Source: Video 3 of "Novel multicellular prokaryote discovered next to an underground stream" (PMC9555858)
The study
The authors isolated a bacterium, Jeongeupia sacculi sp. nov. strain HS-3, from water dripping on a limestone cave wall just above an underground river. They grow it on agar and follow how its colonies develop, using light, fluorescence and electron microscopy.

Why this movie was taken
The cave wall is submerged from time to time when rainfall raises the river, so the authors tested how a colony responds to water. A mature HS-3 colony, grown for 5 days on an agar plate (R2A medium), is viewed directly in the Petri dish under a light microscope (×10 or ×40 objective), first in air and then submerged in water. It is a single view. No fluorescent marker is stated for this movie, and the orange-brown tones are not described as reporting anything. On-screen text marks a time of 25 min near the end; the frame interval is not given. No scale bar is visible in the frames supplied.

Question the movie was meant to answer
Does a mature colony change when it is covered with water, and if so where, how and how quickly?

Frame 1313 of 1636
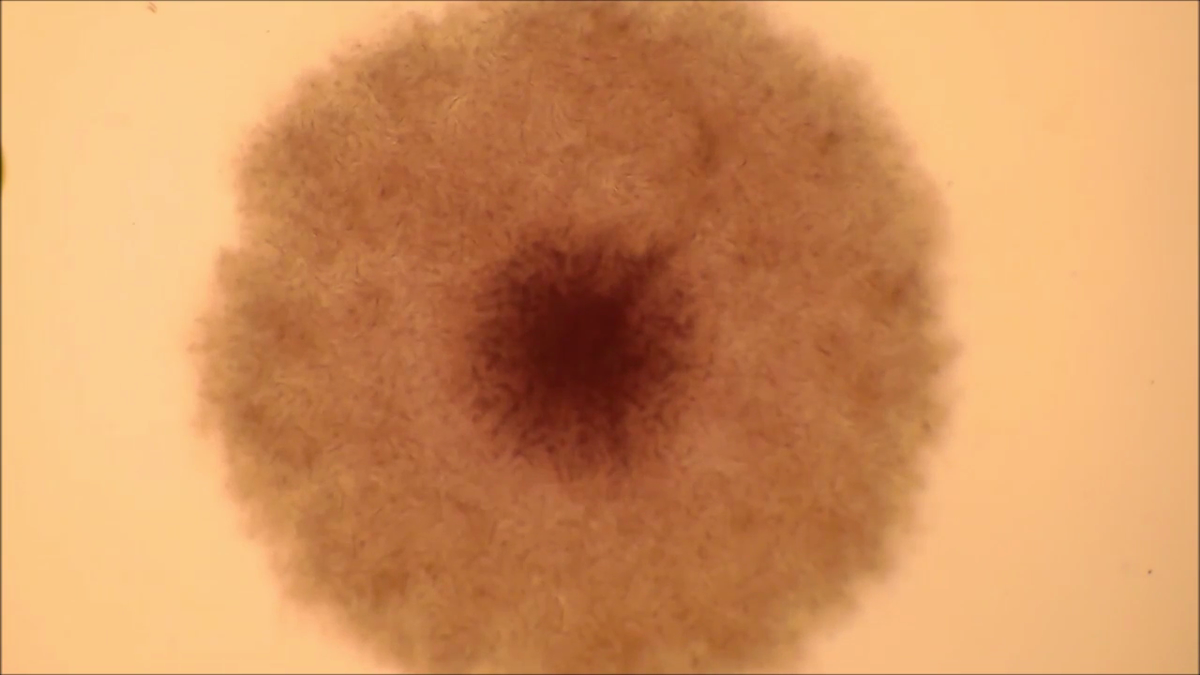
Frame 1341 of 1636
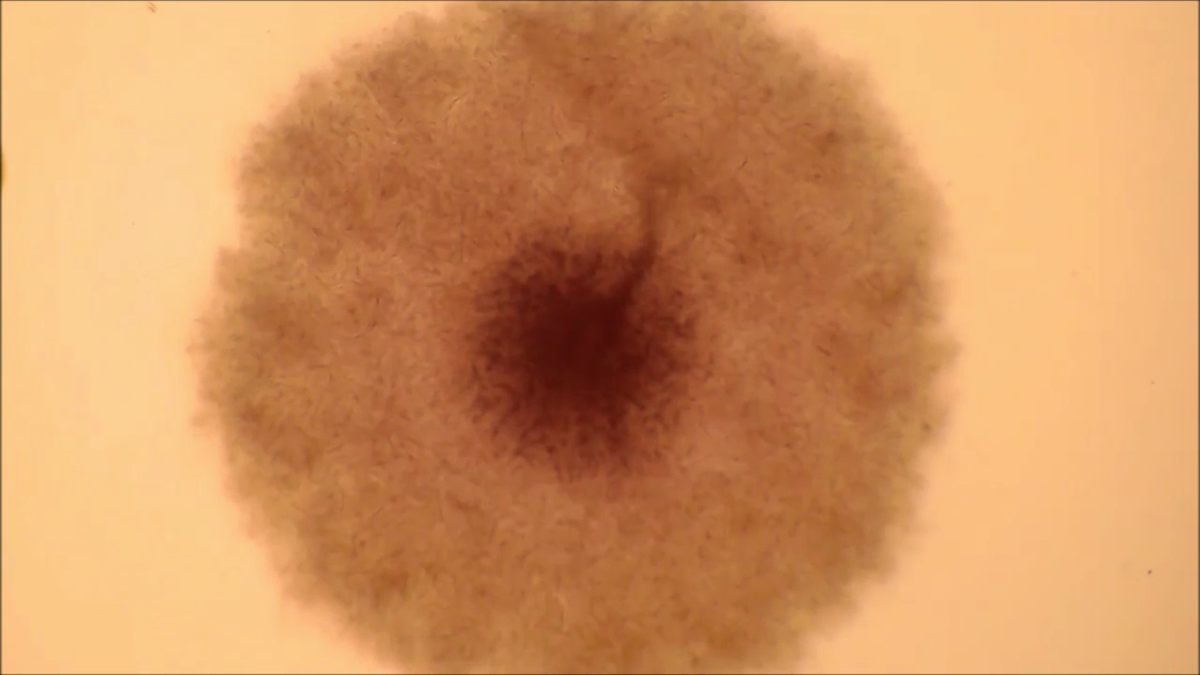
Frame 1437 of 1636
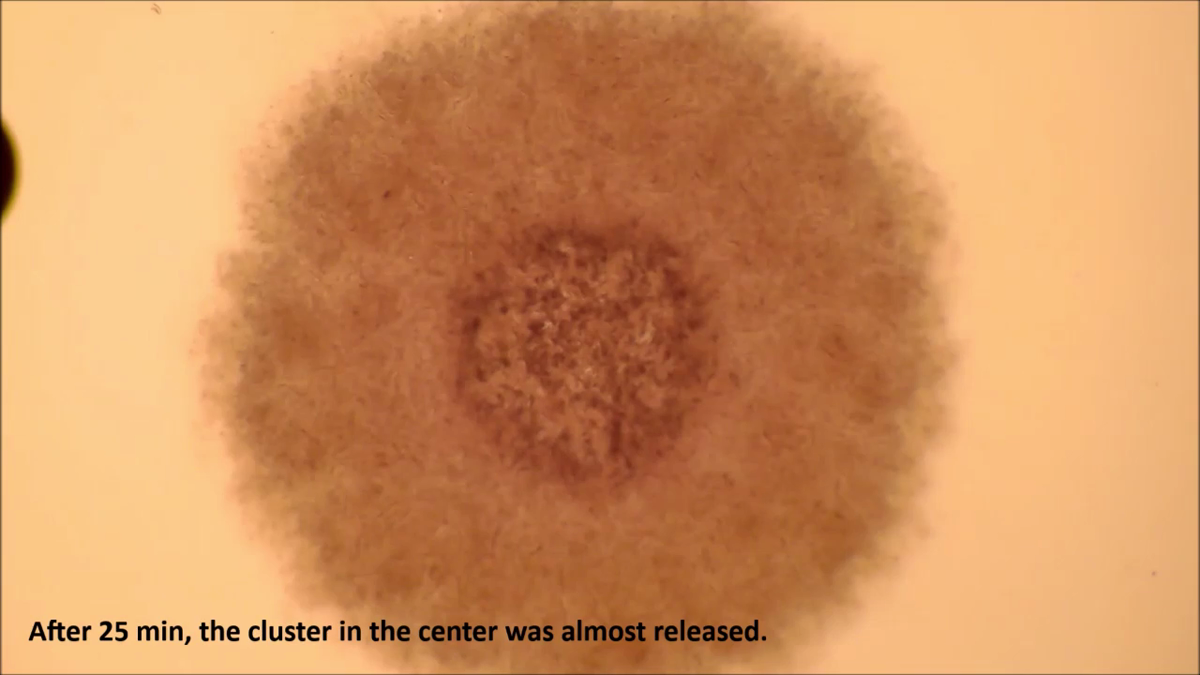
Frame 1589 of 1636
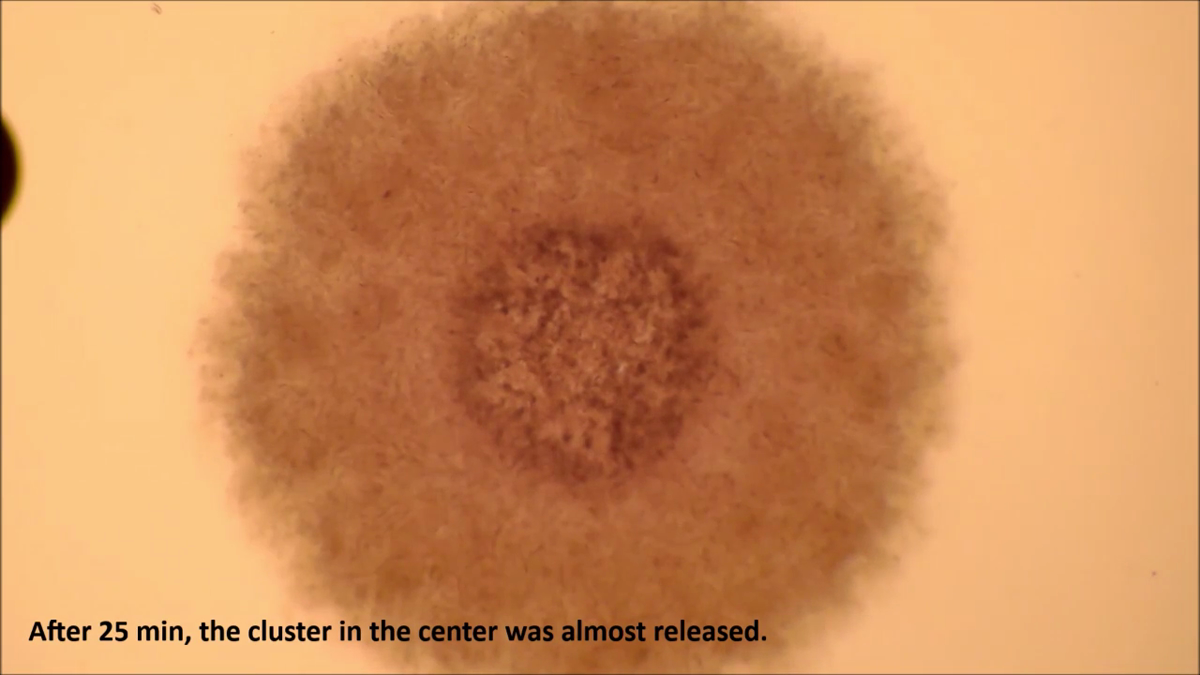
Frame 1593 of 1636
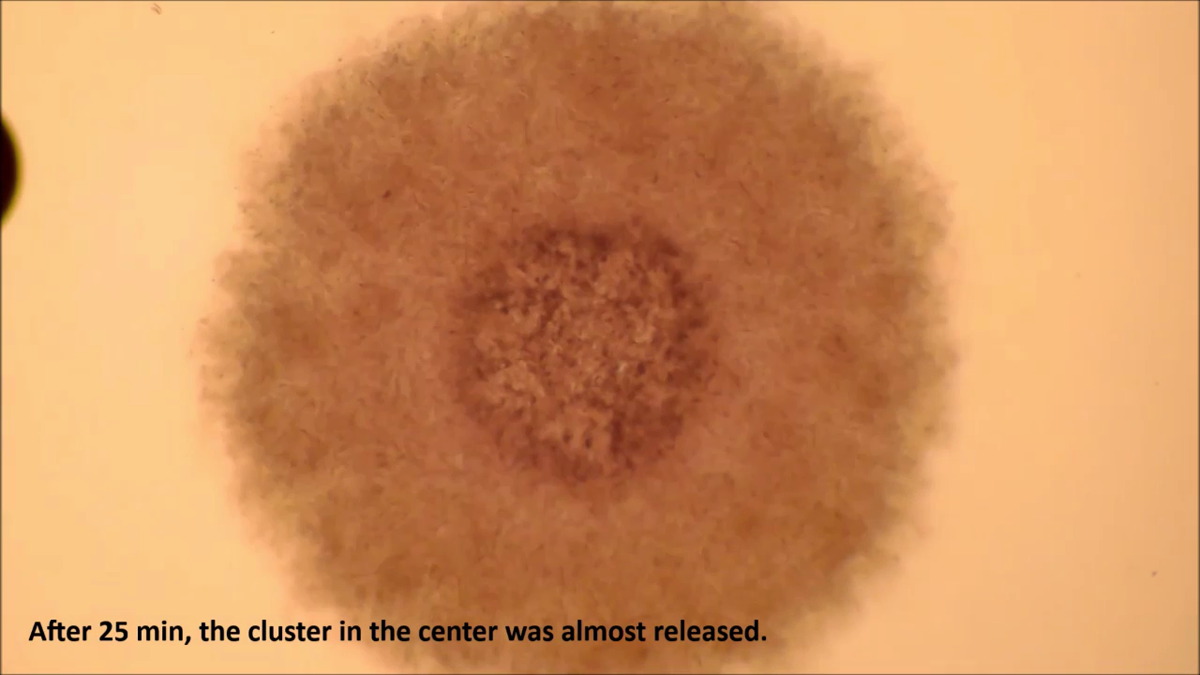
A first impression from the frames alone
The emptied centre is a sharply bounded disc, somewhat wider than the dark core, with remnants along its border. Seen: the core has a diffuse, graded edge up to frame 1341, yet the 25 min view shows a nearly circular bed with an abrupt border and a dark rim. By eye it is about 15-20% wider than the core just before. The surrounding layer stays in place. A mound washing away grade by grade would be expected to leave a gradual slope. Inference: the releasable cells may occupy a discrete compartment with a real boundary, such as a wall of filaments or a lifted cover that collapses, and the border may mark where cell type or adhesion switches. Notes 17 and 18 called the footprint similar and did not discuss the sharp edge.

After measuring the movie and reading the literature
Emptied colony centre roughly keeps its old outline
In the one colony filmed under water, the dark centre empties and leaves a roundish bed with a dark rim, whose outer edge lies only 2-6% further out than the dark core's edge did just before and is about as steep, so most of the border was already there.

What could not be tested comes first. The emptying happens behind a title card, only one submerged colony is available, and no emptied colony was sectioned or stained. A wall, a collapsing cover or a change of cell type at the border is therefore untested.

What is seen, in one of one colony: the dark core is gone and a mottled, roundish bed with a darker rim remains in a surrounding layer that stays in place. In registered optical-density profiles the rim peaks at a radius of about 115 px and density is lower inside.

Two parts of the first description do not hold as stated. The bed is 2-6% wider at equal density, not 15-20%; only 7-14 of 180 directions in green, and 10-16 in red, exceed 15%. A figure of 18-19% appears only when each profile is scaled to its own, very different, peak. The outer flank is also about as steep as before over 16 px (0.0052 and 0.0054; 97 of 180 directions steeper). The rim's texture partly carries over (correlation 0.44, rotated copies at most 0.11).

Several measurements count against a completely unchanged edge. The small outward shift is consistent (125-156 of 180 directions in green, 119-159 in red), the central 8 px of the flank steepen by 22% in green and 17% in red, and the outline matches less well across the cut than within either side. Rim texture contrast rises about 23%, and focus does not explain it, since the outer layer is equally crisp before and after. Slope relative to peak doubles, which is probably why the border looks abrupt. The colony margin meanwhile moved slightly inward. The core had been widening before the cut.

The best reading is that the contents left and an old margin, little displaced, became visible (about 75%). That it is the border between filaments and coccobacilli is inferred from other colonies: Nile-red sections, fluorescence of mature colonies and Video 2. A mound with a residue ring remains possible (about 25%), because the profile before emptying is smooth, with no break at the rim.

The source paper prints the emptied bed in Fig 4D, says the filament architecture is left behind and draws a releasing dome; its commentary describes ejection from a pore. Hollow microcolonies with an immobile wall are known in Pseudomonas. What is left as new is one measurement of edge position and slope in one colony, of low interest.

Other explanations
(1) Mound without a discrete compartment, leaving a residue ring. For: the pre-cut profile is smooth over about 100 px with no break at the rim. Against: bordered internal regions in other colonies. About 25%; the movie alone does not separate it from the best explanation.
(2) Lifted cover that collapses into a rim. For: stained dome, 'semi-closed sphere'. Against: surrounding texture stays registered; no collapse filmed. About 20%, compatible with the best explanation.
(3) Focus or display change across the cut. Tested and not favoured: outer-layer fine contrast is the same at frames 1339 and 1438 (0.0065), blurring to sigma 5 px moves the fixed-OD radius by at most 1 px, and surrounding green OD is 0.284 before, 0.291-0.295 after. Under 5%.
(4) A small real outward shift or spread of the edge, on top of the best explanation. For: 125-156 of 180 rays outward in green, focus excluded. Against: the core was already widening. About 55%; cause untested.
(5) Whole-colony swelling or magnification. Against: the colony margin moves in by about 6 px. Under 5%.

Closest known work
Nearest: PMC9555858 (source, opened): same colony, same emptied bed (Fig 4D) and the compartment idea. Left as new: only the measurement that the outer edge moved 2-6% and kept a similar slope, in one colony.
PMC9553208 (eLife Insight, opened): coccobacilli stored between filament stacks and ejected from a central pore; no edge measurement.
PMC2654510 (P. aeruginosa, passages opened): dispersing cells in a matrix cavity inside an immobile bacterial wall; different organism, no immersion trigger in the passages read.
PMC10746223 (P. aeruginosa, passages opened): central voids and bagel-like microcolonies after native dispersion; signalled active escape.

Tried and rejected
Outer radii scaled to each profile's own peak were rejected, because the green peak falls about 4.5-fold (0.75 to 0.166) and the central value about 8-fold or more. An outer-layer fine-contrast figure in a check (0.006 to 0.042) was discarded because the annulus included the caption; it was redone without it in a check. The Video 2 border measurement in a check picked up black side bars; redone in a check (0.0033-0.0060 OD/px, other optics, not compared directly). The frame-1339 colony-edge control in a check segmented the core; the margin slope was redone in a check (0.0040 before, 0.0039 after). Extrapolating pre-cut widening across the cut was not used, as the missing interval is of uncertain length. Core OD before frame 840 was not compared because of a tone jump.

